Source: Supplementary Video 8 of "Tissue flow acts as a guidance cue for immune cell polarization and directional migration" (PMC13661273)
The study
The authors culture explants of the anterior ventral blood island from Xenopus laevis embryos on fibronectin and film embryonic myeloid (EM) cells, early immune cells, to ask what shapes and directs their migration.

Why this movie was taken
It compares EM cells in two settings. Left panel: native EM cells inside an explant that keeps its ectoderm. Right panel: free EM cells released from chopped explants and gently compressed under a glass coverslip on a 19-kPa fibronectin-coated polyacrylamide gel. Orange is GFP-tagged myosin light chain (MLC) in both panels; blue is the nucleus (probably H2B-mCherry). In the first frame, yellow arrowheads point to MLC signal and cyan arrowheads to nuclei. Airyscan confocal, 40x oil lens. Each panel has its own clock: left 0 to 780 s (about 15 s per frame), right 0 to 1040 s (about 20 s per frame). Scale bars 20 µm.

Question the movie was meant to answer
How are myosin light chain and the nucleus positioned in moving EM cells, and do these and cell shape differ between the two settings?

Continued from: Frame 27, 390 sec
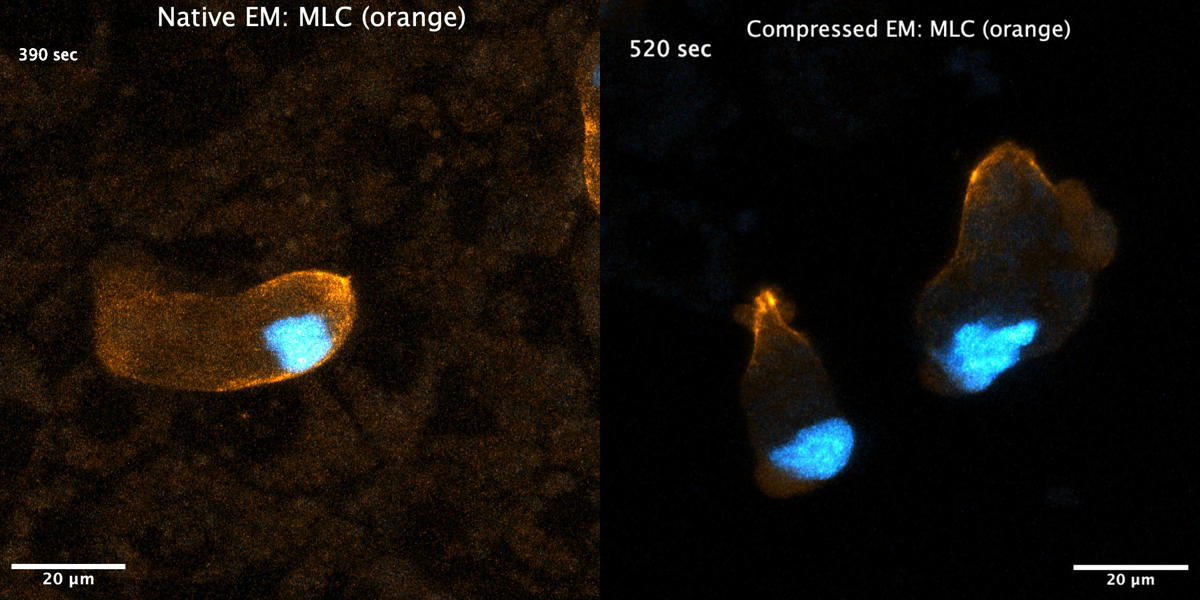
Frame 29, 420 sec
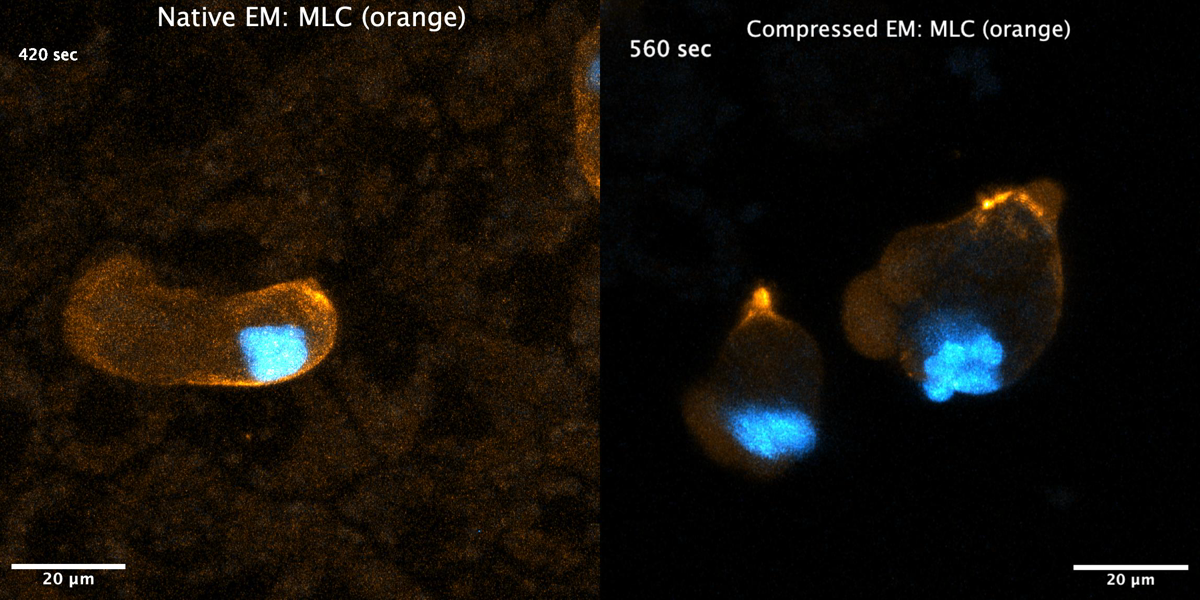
Both compressed cells stall as blebbing shifts to new flanks, although MLC and nucleus stay at opposite ends. The neighbour's front gains only about 1 µm in 40 s while its MLC-rich rear is drawn in about 8 µm, so it rounds up. First, small blebs bulge around the rear and the smooth MLC cap breaks up; within 20 s MLC condenses into a bright, indented band. Its earlier flank bleb is gone, and MLC-poor blebs swell on the opposite side. The nucleus shifts about 4 µm that way and folds into several joined lobes, probably squeezed by flow and confinement rather than fragmenting.

The first cell's tail stays put as MLC concentrates into a tight tip, supporting attachment there. A broad bleb opens beside its front and the nucleus slides about 7 µm toward it, largely in the last 20 s: steering without advance.

The native cell keeps crawling: its front gains about 5 µm and curves to one side, with the nucleus following by 4 µm and the MLC-capped rear by 3 µm.

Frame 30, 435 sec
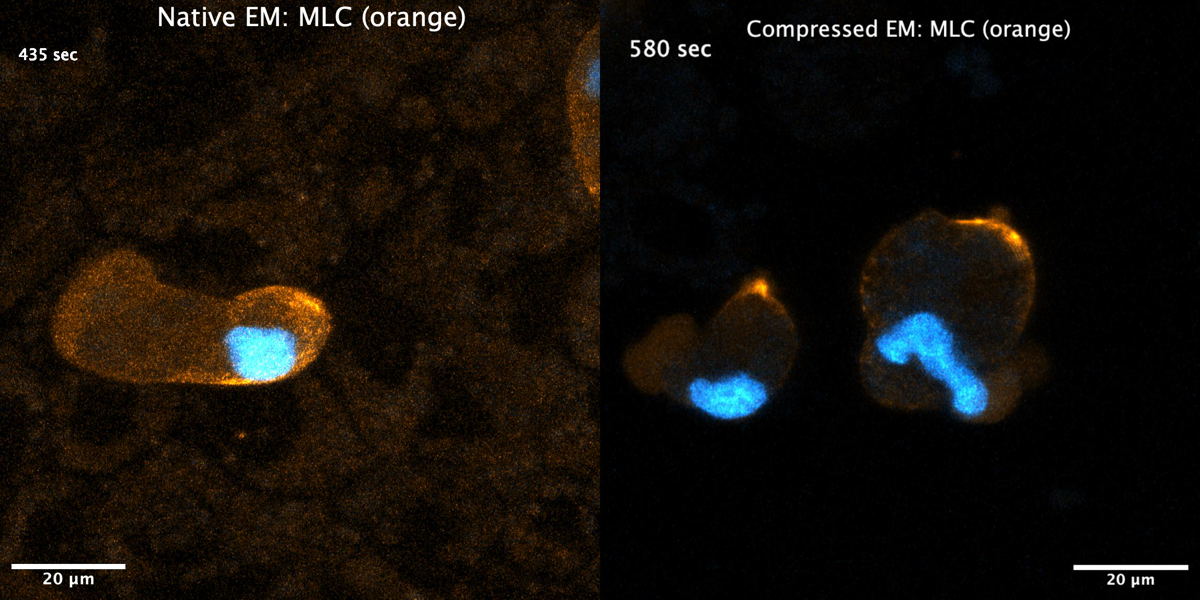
The compressed cells redirect pressure into new blebs while MLC holds the opposite pole. The neighbour moves again: its front and MLC-rich rear each advance about 5 µm in 20 s while a background speck stays put. The old flank bleb is gone, with patchy MLC on that side, probably re-forming cortex. Two lobes now bulge at the front, one thinly rimmed with MLC. The nucleus has unfolded from a lobed cluster into a long, bent rod, one end reaching into the MLC-poor lobe, probably drawn by flow through a narrow bleb base, though tilting could contribute.

The first cell pivots about its tail. The tip moves only about 2 µm while the nucleus swings about 10 µm; the old front cap is withdrawn as the flank bleb swells, so anchorage again limits advance.

The native cell gains about 2 µm at its front. A waist reappears just ahead of its nucleus, separating a broad front from the MLC-lined rear, consistent with another tissue gap or local contraction.

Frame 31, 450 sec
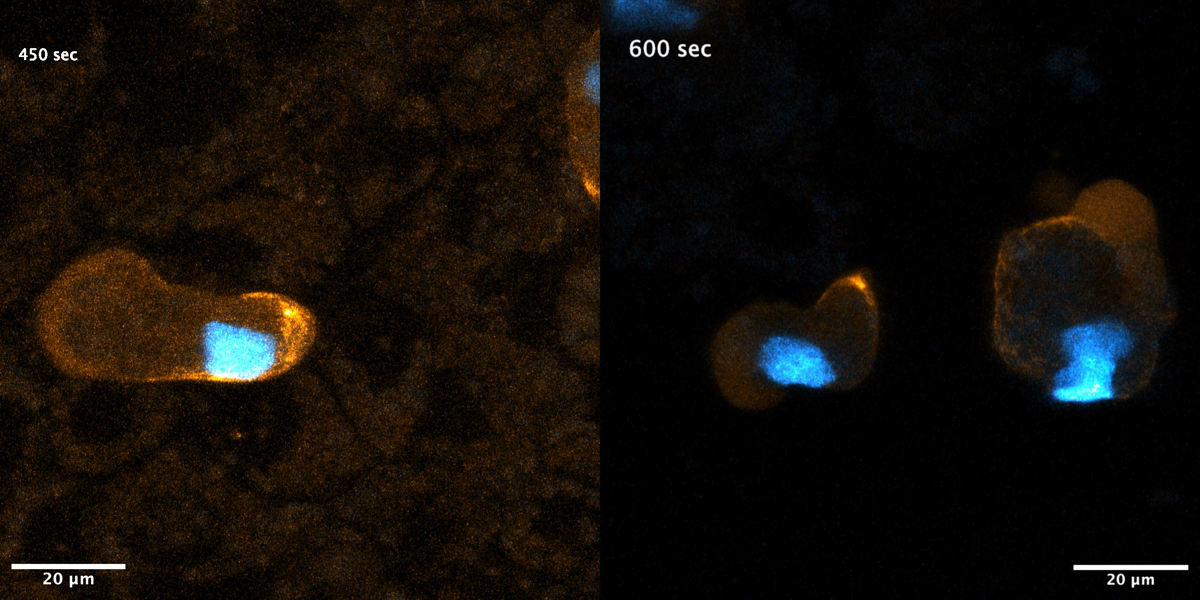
The compressed neighbour abruptly loses its focused contractile rear. Background specks shift about 17 µm along with both compressed cells, so their apparent travel is mostly field movement. Allowing for this, a large, MLC-poor bleb now bulges where the neighbour's bright MLC band lay, while MLC remains as a thin rim on the adjoining cortex. Probably the contracting cortex tore or membrane lifted off it. One front lobe is withdrawn as the bent nuclear rod gathers into a compact hourglass near the opposite edge. Its flat base may partly reflect motion during scanning.

The first compressed cell still pivots: its MLC tip barely moves relative to the specks, while its nucleus shifts about 8 µm toward the flank bleb, which has merged broadly with the body.

In the native cell, front and rear both advance about 3 µm. MLC condenses into fibrous patches behind the nucleus, which moves slightly farther and squares off as it enters the neck, consistent with rear squeezing.

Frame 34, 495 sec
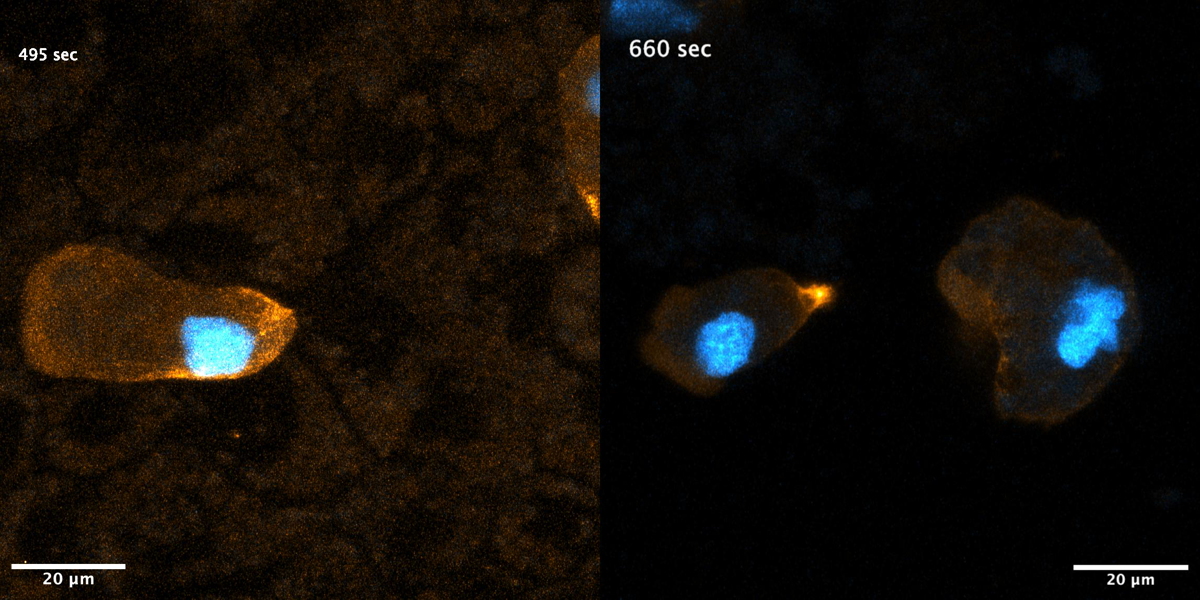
The first compressed cell turns pivoting into travel as its tail lets go. Its nucleus and front advance about 12-13 µm in 60 s with the background steady, while the MLC tip moves about 7 µm, mostly in the middle 20 s. That slip follows small blebs and splayed MLC strands at the tip; the strands then condense into one spot, probably contracting cortex that pulled the attachment free. MLC-poor front lobes come and go, yet the nucleus stays ahead.

The neighbour loses polarity instead and wobbles without lasting progress. Its rear bleb is absorbed, leaving patchy MLC there, as another balloons on a flank and gains an MLC rim within 20 s, consistent with cortex re-forming beneath membrane. MLC ends thin and unfocused. The nucleus swings onto the opposite flank; its hourglass persisted once the image steadied, so that shape was real.

The native cell's rear tapers and advances about 4 µm with the nucleus, its front 2-3 µm. MLC spreads along the tapered rear edges, and the nucleus becomes less square.

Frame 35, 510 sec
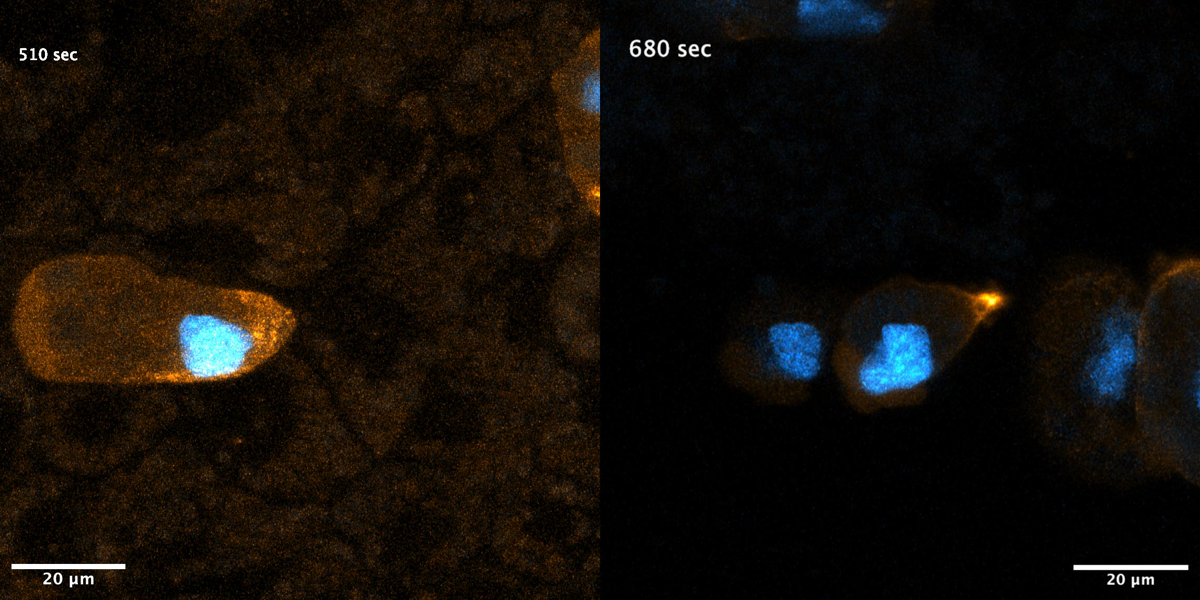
The native cell continues its steady crawl, with the front gaining about 2 µm and becoming blunter. The rear tip and nucleus barely move, so the cell lengthens slightly. MLC spreads from the rear cortical edges into finer patches just behind the nucleus, which stays in the MLC-rich half. One 15 s step cannot show whether the rear is loading for its next pull.

The compressed cells have not divided, nor have new ones probably arrived. Both appear with a fainter partner offset by a similar distance, and a third cell at the field's edge shifts about 33 µm the same way, as do the out-of-focus cells, which fits the field jolting during the scan. Once that shift is subtracted, the first cell has gained only about 3-4 µm, nucleus first. Its MLC tip and nucleus keep almost the same separation, so its polarity persists, with an MLC-poor lobe still beside the nucleus. The angular nuclear outline and clipped front lobe may be scan distortion. The neighbour lies largely outside the field, so whether it has regained a contractile pole remains open.

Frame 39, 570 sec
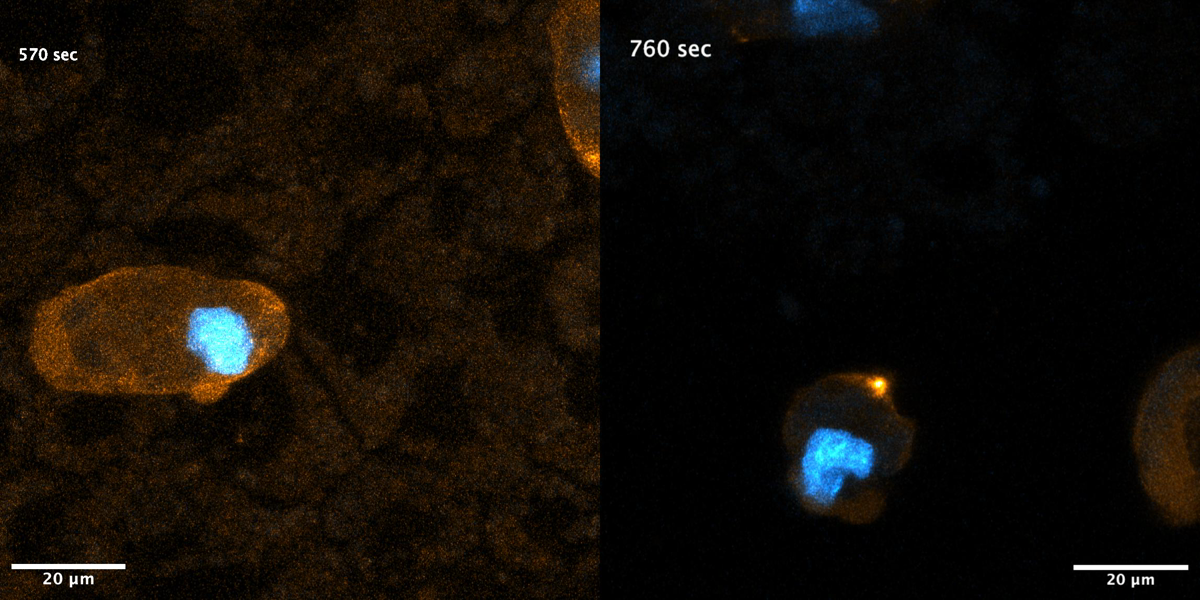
The native cell pauses: over 60 s its front draws back about 4 µm, while the nucleus stays put and the MLC-rich rear advances only about 1 µm. I left open whether the rear was loading for its next pull; instead, its fibrous MLC patches thin into a rim and the tapered end rounds. By the end, a small bleb bulges beside the nucleus, so blebbing is not exclusive to compressed cells. Probably the front lost grip or met an obstacle. The nucleus remains in the rear half.

The first compressed cell is single again, supporting the jolt reading. In the last 60 s its nucleus travels about 18 µm and its MLC spot about 21 µm, while a background speck shifts only 3–4 µm. The nucleus and front lurch first, stretching the cell around a neck; then the rear catches up as MLC condenses. This fits detachment plus rear contraction. Blebs then bulge around the front, and the soft nucleus curls into a horseshoe beside one of them.

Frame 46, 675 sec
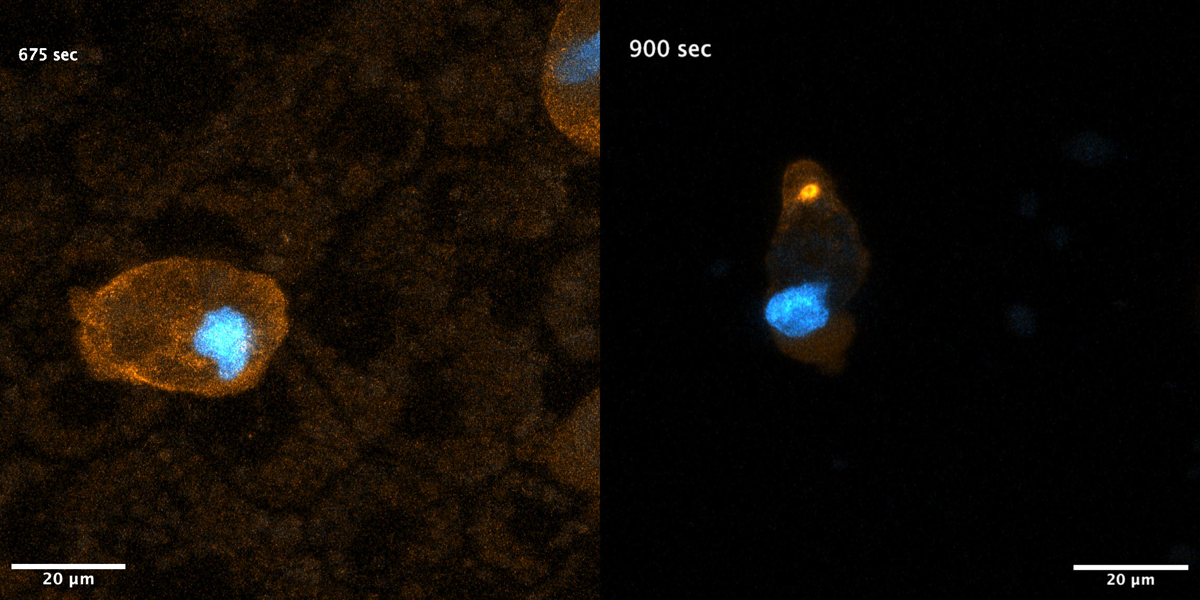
The native cell's pause becomes a collapse of its front. After 600 s the front draws back about 7 µm, becoming ragged as though parts still hold to neighbouring cells, while the rear and nucleus hardly move and the cell rounds up. The bleb beside the nucleus is absorbed within 15-30 s, and the nucleus, round before, keeps a blunt lobe pointing at that site, probably pushed there by the same flow. MLC now lines most of the cortex, front included, with fibrous patches inside, so contraction may no longer be confined to the rear. The nucleus keeps its position near the old rear, so this is not yet a reversal.

The first compressed cell instead makes its longest run. Once corrected for a jump of the field, its MLC spot and nucleus travel about 45–50 µm in the last 120 s, nucleus first. The MLC-poor bulges settle into one lasting front lobe, supporting the idea that a single dominant front allows persistence. The nucleus withdraws a thin arm and becomes a compact oval. Late on, the cell stretches and a small bulge forms behind the MLC spot, probably membrane lifting off cortex.

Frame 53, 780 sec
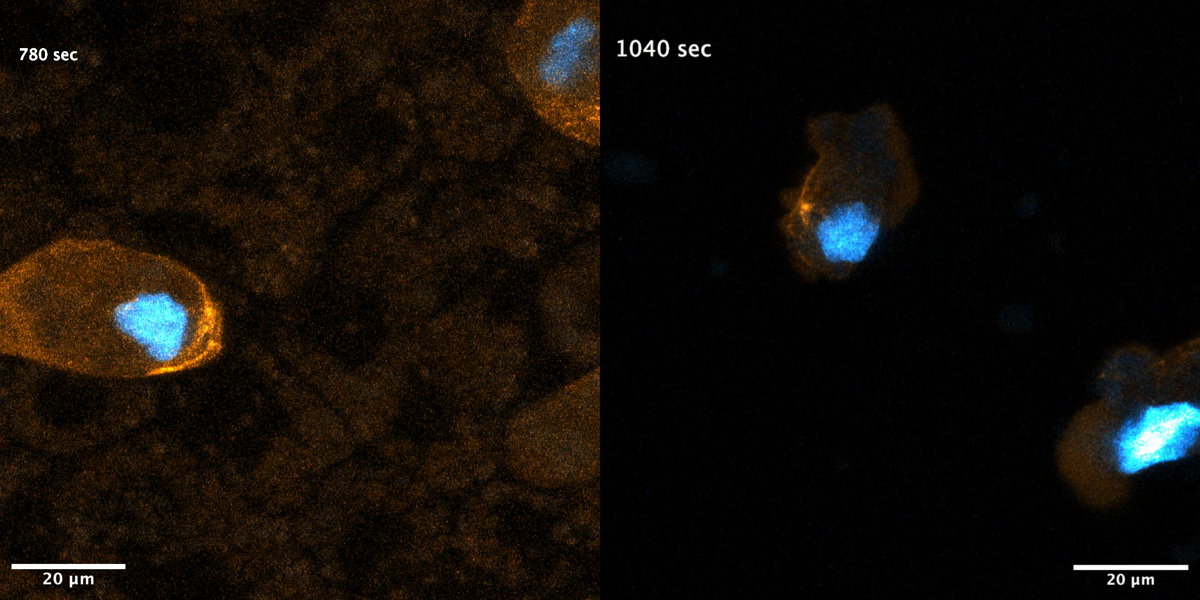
The native cell rebuilds its old polarity and resumes crawling, so its collapse was a long pause, not a reversal. By 720 s its front pushes out again, reaching the edge of the field by 750 s, while MLC still lines most of the cortex; from 750 s MLC gathers behind the nucleus, ending as a bright rear cap. Rear and nucleus advance about 11-12 µm, almost all after 720 s. Front extension thus precedes visible MLC focusing, which probably then drives rear retraction.

The first compressed cell loses its persistent run. Blebs erupt around the MLC end, its spot breaks into strands and the old front is withdrawn. A new MLC-poor lobe then grows on the former rear side, while the nucleus slides back about 16 µm to lie beside re-formed flank MLC. Nucleus-first is therefore a tendency in this setting, not fixed.

A compressed cell, possibly the earlier neighbour returning, comes into view and travels with its nucleus beside an MLC-poor bleb at the leading side. One drifting body suggests local flow may contribute, although other specks stay still.

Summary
Embryonic myeloid cells crawl by coupling myosin contraction at one end to protrusion at the other. MLC-GFP marks where myosin lies, not how hard it pulls. In the explant, one spindle-shaped native cell's nucleus moved about 66 µm in 780 s, of which roughly 10 µm was drift of the surrounding explant, with its MLC-rich end trailing and its nucleus just inside that end. It shortened as rear MLC thickened (105–210 s), then crept steadily. From about 510 s it stalled, its front collapsed by 675 s and MLC spread around the cortex. The front pushed out again by 720 s, and rear MLC refocused from 750 s.

The compressed cells (right clock) were more erratic. The first pivoted, lost its tail by 240 s, travelled, then pivoted about a re-formed tail that slipped free at 600–660 s. It ran 45–50 µm at 780–900 s, nucleus first, before losing that polarity by 1040 s. Its neighbour surged at 440–520 s, then lost its MLC pole at about 600 s. Probably pressure-driven, MLC-poor blebs repeatedly redirected both.

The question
This movie answers partly. In both settings MLC usually marks the rear, but the nucleus differs. In the native cell it stays about a quarter to a third of the way along from the MLC-rich end (0, 285, 360, 495 and 780 s). In most moving compressed cells it lies ahead, opposite MLC, typically about 0.7–0.8 of the way along (right clock 0, 480 and 660 s). The native cell is elongated (length to width about 2.3) and mostly smooth; the compressed cells are rounder (about 1.4–1.8), bleb heavily and change shape often. The 1040 s frame is an exception, with the nucleus beside flank MLC. Only one native and two compressed cells were followed well, and field jolts limit tracking. Tissue, substrate, confinement and isolation all changed together, so the cause is unresolved. Other work makes both patterns plausible: leukocytes usually carry the nucleus forward but set it back behind the centrosome where pores are too tight [PMC12307229], and strong confinement of zebrafish progenitors raises cortical myosin and bleb size [PMC4328143].

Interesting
First, compressed nuclei reversibly became lobed, rod-like or horseshoe-shaped, often reaching toward blebs, and the native nucleus also put out a blunt lobe where its one clear bleb had formed. Flow through narrow bleb bases may pull in a soft nucleus. The deformation is clear, but the cause is uncertain because tilting could contribute. Fast volumetric imaging with cytoplasmic tracers and altered lamin levels would test this.

Second, the native cell's front re-extended before MLC visibly refocused at the rear, so protrusion may set the axis that myosin then reinforces. Confidence is low: this was one event, and weak asymmetry could be missed. Imaging actin and MLC through many pauses, with local myosin or Rac photoactivation, would test the order.

Third, MLC foci were often followed by blebs just outside them, then by dispersal or tail release. Over-contraction may detach membrane or tear cortex, ending its own polarity. The association recurs, so confidence is moderate, but the mechanism is a guess. Membrane and actin markers, graded myosin inhibition and stronger membrane–cortex linkage, such as active ezrin, would test it.

